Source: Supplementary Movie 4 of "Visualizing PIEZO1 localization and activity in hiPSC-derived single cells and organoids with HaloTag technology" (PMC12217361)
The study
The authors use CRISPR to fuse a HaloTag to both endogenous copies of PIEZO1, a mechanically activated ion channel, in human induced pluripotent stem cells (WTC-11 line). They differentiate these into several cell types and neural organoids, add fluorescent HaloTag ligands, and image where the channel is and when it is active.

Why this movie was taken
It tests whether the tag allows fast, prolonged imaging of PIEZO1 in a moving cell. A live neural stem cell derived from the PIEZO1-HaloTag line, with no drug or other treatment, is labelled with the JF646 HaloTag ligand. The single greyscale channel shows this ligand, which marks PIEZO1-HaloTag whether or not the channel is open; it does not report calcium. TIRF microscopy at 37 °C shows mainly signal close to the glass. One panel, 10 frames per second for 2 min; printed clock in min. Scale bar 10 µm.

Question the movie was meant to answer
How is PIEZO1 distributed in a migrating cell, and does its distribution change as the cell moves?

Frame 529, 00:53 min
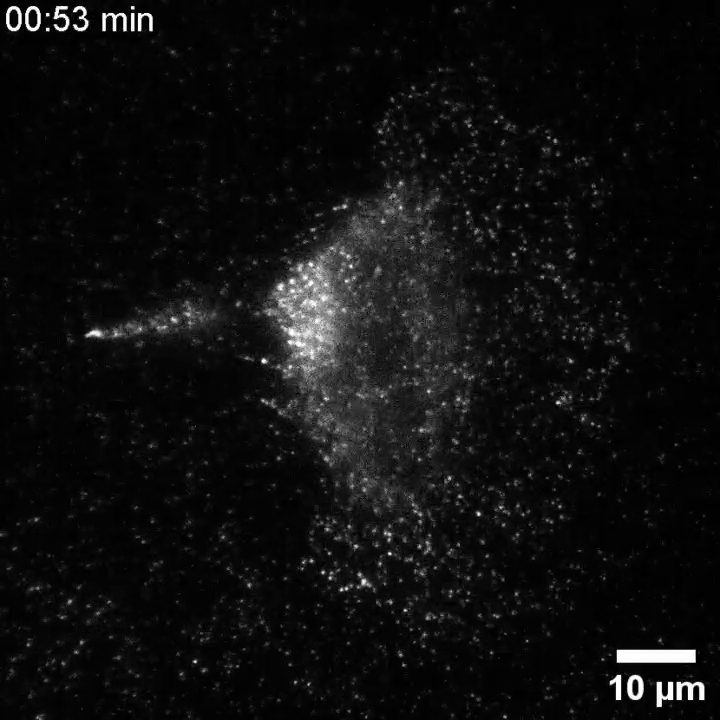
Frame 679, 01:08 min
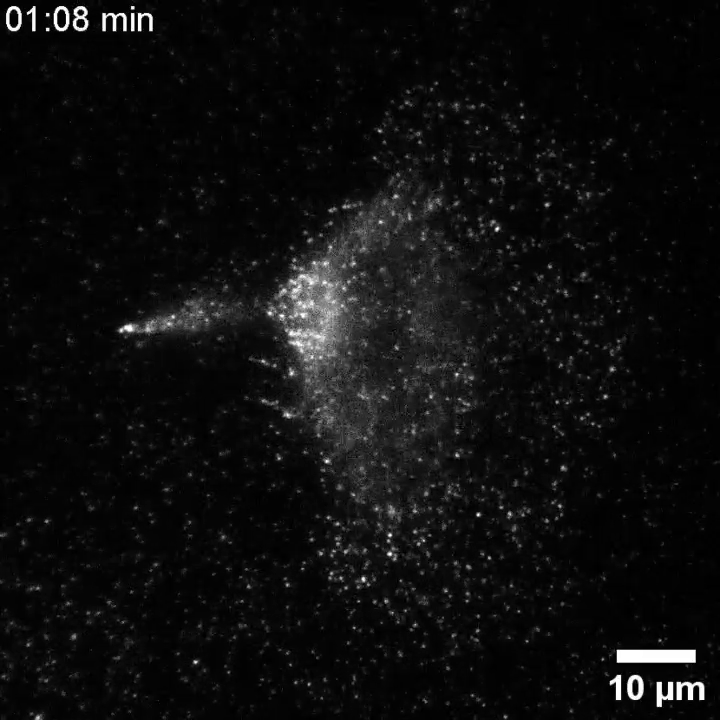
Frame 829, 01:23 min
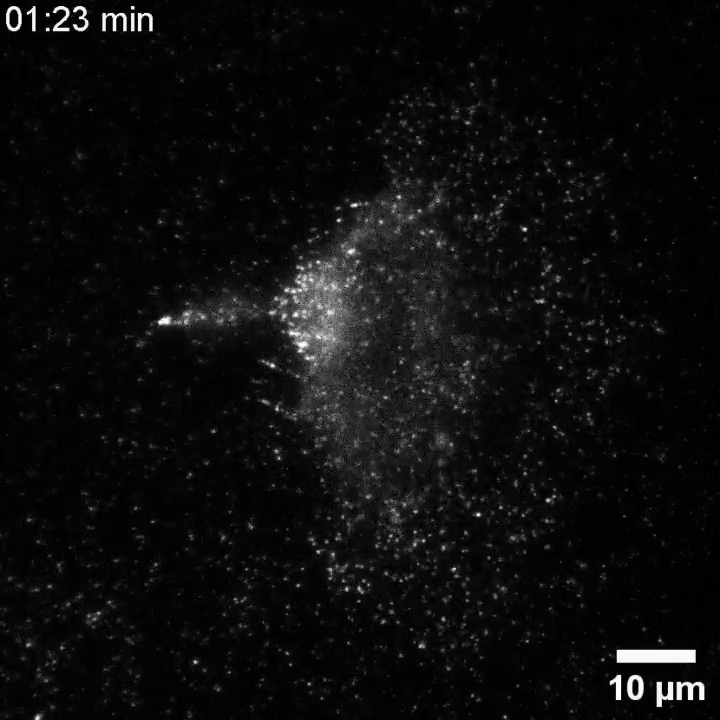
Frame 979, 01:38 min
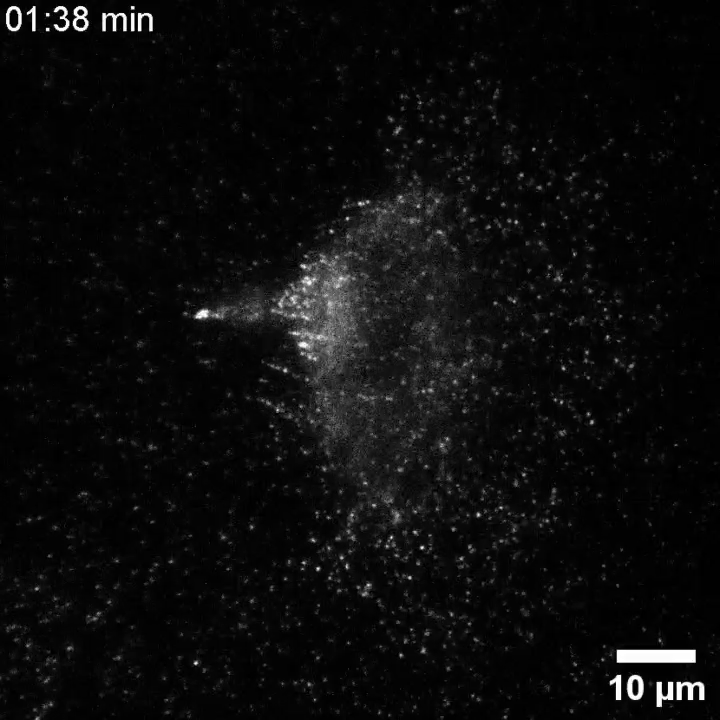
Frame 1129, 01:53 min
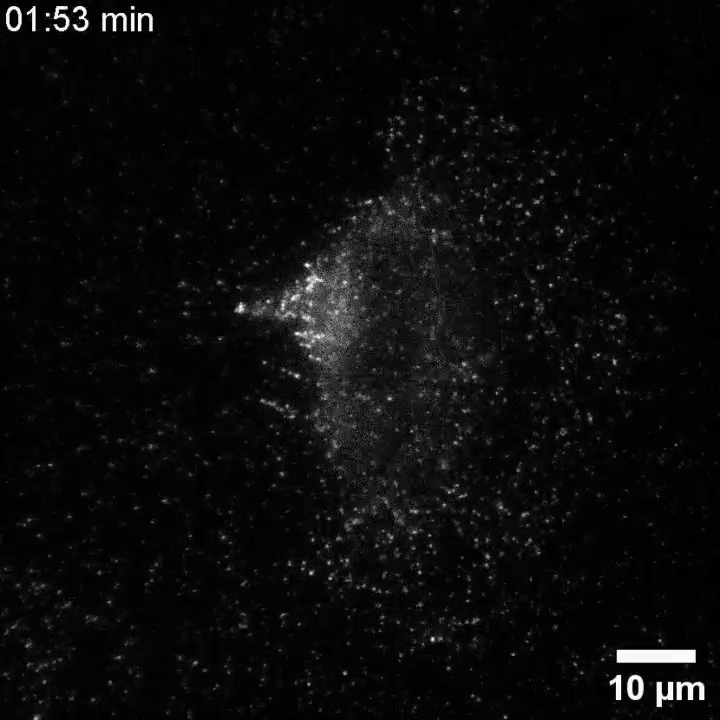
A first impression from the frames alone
PIEZO1 at the tail tip condenses from a streak into one compact bright spot during the fastest retraction. Frames: early on the tip carries an elongated streak several micrometres long. From about 01:01 it tightens into a single compact spot that stays among the brightest objects in the cell until about 01:46, while the rear patch and the tail shaft fade. Passive bleaching would dim the tip along with everything else, so channels are probably being collected there. Inference: the retracting end may sweep up membrane and channels ahead of it, PIEZO1 may cluster at the last adhesion, or the tip may be pressed closer to the glass. In other migrating cells rear PIEZO1 has been linked to retraction, so a condensing spot during acceleration deserves a quantitative look. Total signal at the tip was not measured.

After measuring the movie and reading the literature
Channel signal bunches up at shrinking cell tail
In one neural stem cell pulling in its tail, a streak of PIEZO1 signal at the tail tip shortened to under half its length and later brightened into a blob; the tail's contents were visibly drawing together, but whether that accounts for all the brightening could not be shown.

What is missing comes first. This is one retraction in one cell, with no membrane dye, adhesion marker or height signal, and none of the three other movies opened shows a retracting tail. A test of whether the tail's own contents suffice to make the bright tip was inconclusive.

The cell withdraws a long tail whose end carries a streak of PIEZO1-HaloTag. The streak does become a compact spot, but in two stages. It shortens from 4.4 µm to 2.2 µm by 40-50 s, mostly before the frames the reader named and while the tip moves at only 0.1-0.2 µm/s; head signal is flat meanwhile. The tip then speeds up near 45 s to about 0.3 µm/s, and from 60-70 s the head brightens: raw signal at 80-100 s is 1.2-1.4 times that at 45-60 s in all four windows, while the cell and lamella references fall. Fixed glass puncta do not rise (median 0.92). Against the very start the gain is only 1.07 in the widest window and 1.44 in the narrowest. Clipping makes late values lower bounds. The reader's condition for refutation, a tip signal flat or falling at the bleach rate, is not met.

Seen directly: bright features ride with the tip and draw together as the tail shortens. Material starting 3.1 µm from the tip ends at 1.5-2.6 µm, and the velocity method recovers a known synthetic compression. A punctum fixed to the glass is crossed and left behind. Compaction is therefore real. It is not the whole account. The followed material loses signal between 20 and 40 s, then gains 12-22% raw after 60 s although inflow within 2 µm is near zero; its corrected content at 95 s ranges from 0.84 to 1.62 of the start by method. The head also widens from 0.6 to 1.0 µm. Rounding of the end or closer contact with the glass is the simplest inference; local recruitment remains possible.

Brightening comes after the speed change and shortening before it, so one event gives no causal order.

The source paper reports rear enrichment throughout retraction; Fig. 2C shows the compact tip without comment. The nearest paper, on keratinocytes, reports rear PIEZO1 and edge retraction over hours; membrane accumulation at retracting rears is known from other cells. What remains new is the two-stage, two-minute sequence at one tail tip: a modest example, chiefly useful with a membrane dye.

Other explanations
1. TIRF height or rounding as the main cause of the late brightening (about 22%). For: widening, gain with little inflow. Against: does not explain convergence of separate features. No height signal. 
2. Local recruitment or clustering of PIEZO1 at the tip (about 17%). For: late gain without measured inflow; head/shaft density 1.06 at 0-20 s to 1.60 at 80-100 s; several settings give corrected content above 1 (up to 1.62). Against: head/shaft ratio is not monotonic (1.50, 1.36, 1.22 in between), most settings need no net supply, no membrane reference. 
3. Bleaching or display artefact (about 3%). Bleaching cannot raise raw signal; clipping hides gain. 
4. Sweeping up of substrate-bound puncta (about 3%). One fixed punctum at x=187 px is crossed and left behind (1 of 1 examined). 
5. PIEZO1 at the tip causing the acceleration: not supported. Speed step near 45 s, brightening at 60-75 s; r is 0.92-0.94 with speed leading by 6-24 s and 0.87 at zero lag, but these are two trends in one event. Shortening, however, begins before the speed step, so order does not exclude a role.

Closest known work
Nearest: PMC8577841 (opened): PIEZO1-tdTomato enriched at the rear of single migrating keratinocytes; enrichment at wound edges followed by retraction over hours, frames every 10 min. Same: channel at a retracting rear. Left as new: shortening then brightening at one tail tip within 2 minutes, in one human neural stem cell.
PMC6863396 (opened): plasma membrane accumulates at the retracting rear of fast cells, tension falls, caveolae form. Same: the compaction idea. Differs: no PIEZO1 in the passages read.
PMC9719557 (opened): Piezo1 depleted from filopodia, proposed to be kept at the rear rather than lost to retraction fibres. Differs: curvature sorting, not retraction dynamics.
PMC7930019 (opened): Piezo1-GFP plaques move to extending tips, with paxillin; clusters stay in tails under GsMTx4. Differs: extension over hours, overexpression.
PMC10942591 (opened): Piezo1 at the leading edge of T cells; opposite polarity.
Source: PMC12217361 (opened).

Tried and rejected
Conservation of followed material, run with four velocity settings and three bleach references: inconclusive (0.62-1.62 at 95 s). My earlier statement that existing content is enough was too strong and is withdrawn. Synthetic compression used to check the velocity method: passed. First tracker discarded. Whole-tail total unusable after the base merged with the body, with a jump near 77 s. Single-window half-maximum length noisy at 25-45 s; replaced by 10 s averages. Windows wider than 1.5 µm half-width ran off the strip. Two side-fibre boxes at the rear show no late rise (146 to 33, 133 to 90), but they are not retracting tails. Supplementary Movie 3, same cell type, shows no comparable retraction and is heavily compressed.

